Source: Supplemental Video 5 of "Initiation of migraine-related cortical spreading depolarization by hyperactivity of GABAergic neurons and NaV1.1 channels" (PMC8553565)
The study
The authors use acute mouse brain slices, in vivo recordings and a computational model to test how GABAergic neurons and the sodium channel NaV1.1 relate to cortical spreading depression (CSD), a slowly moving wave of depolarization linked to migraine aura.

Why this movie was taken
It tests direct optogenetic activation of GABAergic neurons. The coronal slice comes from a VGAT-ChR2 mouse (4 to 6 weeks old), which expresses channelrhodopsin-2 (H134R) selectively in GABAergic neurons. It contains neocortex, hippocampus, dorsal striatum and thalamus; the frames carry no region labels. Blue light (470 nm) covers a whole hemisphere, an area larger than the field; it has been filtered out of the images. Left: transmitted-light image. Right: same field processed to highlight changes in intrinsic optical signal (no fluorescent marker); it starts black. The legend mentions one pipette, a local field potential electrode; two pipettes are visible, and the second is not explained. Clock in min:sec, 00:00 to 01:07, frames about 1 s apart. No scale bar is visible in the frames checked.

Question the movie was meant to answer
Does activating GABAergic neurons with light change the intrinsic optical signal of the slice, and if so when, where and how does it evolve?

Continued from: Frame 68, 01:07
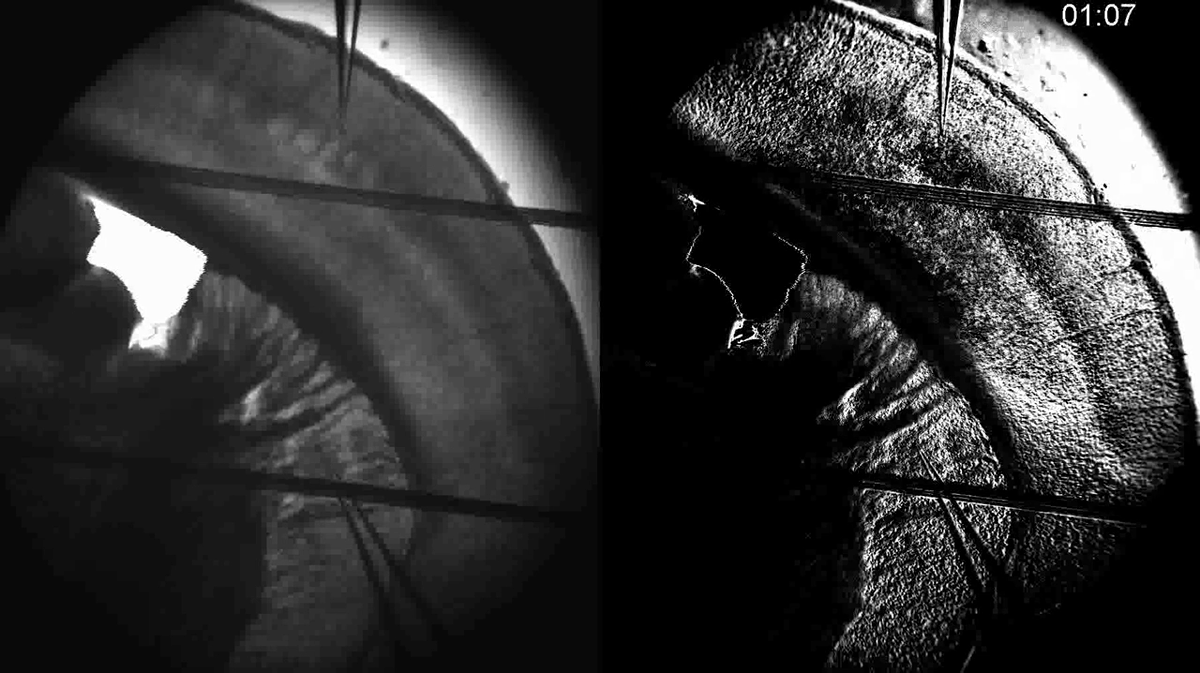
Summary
Spreading depolarization ignites when neurons release potassium faster than pumps and astrocytes clear it; potassium and glutamate then recruit neighbouring tissue. In this slice, channelrhodopsin-2 should depolarize GABAergic neurons directly, so their firing probably supplied the potassium, although neither firing nor potassium was measured. In a related model, holding extracellular potassium down prevented ignition (PMC8345895). The tissue was unlit through 00:05, and the light label was on by 00:06. For about 15 seconds cortex had no wave; the slight, diffuse brightening was shared by striatum and bath and was largely drift. A faint row of spots in middle layers beside the cortical pipette, probably layer 4 barrels, became visible by 00:18. It broke away sharply at 00:20 to 00:21, reached upper layers at about 00:25 and the deepest layers around 00:33 to 00:36. The label disappeared between 00:28 and 00:29, yet the front travelled both ways along cortex. It moved at roughly 3 to 4 mm/min in upper layers at first, then 2 to 3, and somewhat under 2 near the poorly lit lateral margin, assuming 1 mm-thick cortex. By 01:07 superficial cortex stayed well above baseline, while the deepest strip and a mid-cortical stripe were back near it. Striatum showed no wave; still deeper grey matter was too dark to judge.

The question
Yes: during illumination, the cortical intrinsic signal changed from quiet into a focal, then propagating, response. The focus ignited about 15 seconds after light onset (00:20 to 00:21), expanded by 00:27, and travelled on after the light label disappeared (00:36, 00:45, 00:54, 01:03). Bright tissue dimmed behind the front in deep and middle layers. The movie therefore answers when, where and how clearly for this slice, but causation only partly. It shows no unlit or ChR2-negative control and no blocker, so light, heating or pipette injury cannot be excluded as contributors. No voltage trace confirms depolarization, and one slice cannot show reliability.

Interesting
First, one visible focus formed beside the pipette although light covered the hemisphere (00:18 to 00:27), over pale patches that look like layer 4 barrels. Layer 4 is where depolarization starts in oxygen- and glucose-deprived rat barrel cortex (PMC5736969), so these layers may have a lower threshold; pipette damage is the alternative. The location is fairly certain, the layer name probable, the cause unknown. Moving or omitting the pipette, staining barrels and mapping potassium would separate these.

Second, striatum showed no wave despite its mostly GABAergic population. It can carry one: a potassium puff launches a clear optical wave through striatum elsewhere in the study. Missing regenerative circuitry or optical masking are therefore poor explanations, and failure to ignite is more likely, through weaker expression or drive, less potassium per spike, or stronger clearance. A delayed striatal wave is also possible, since under osmotic stress or oxygen-glucose deprivation striatal events followed cortical ones by 1 to 2 minutes (PMC8094470). Striatal voltage and potassium recordings with longer light and filming would test this.

Third, the layers behaved differently: upper layers led the front by about 10 to 15 seconds, deep cortex dimmed to baseline within seconds, and superficial cortex stayed bright (00:45 to 01:07). Faster superficial spread is known for cortical spreading depolarization (PMC12136302). A potassium puff in another movie of the study also left deep cortex dark and superficial cortex brighter, so the pattern is probably not specific to light. Layers may differ in swelling, dendritic beading or clearance. Two-photon dendrite imaging with laminar potassium and voltage recordings would test it.

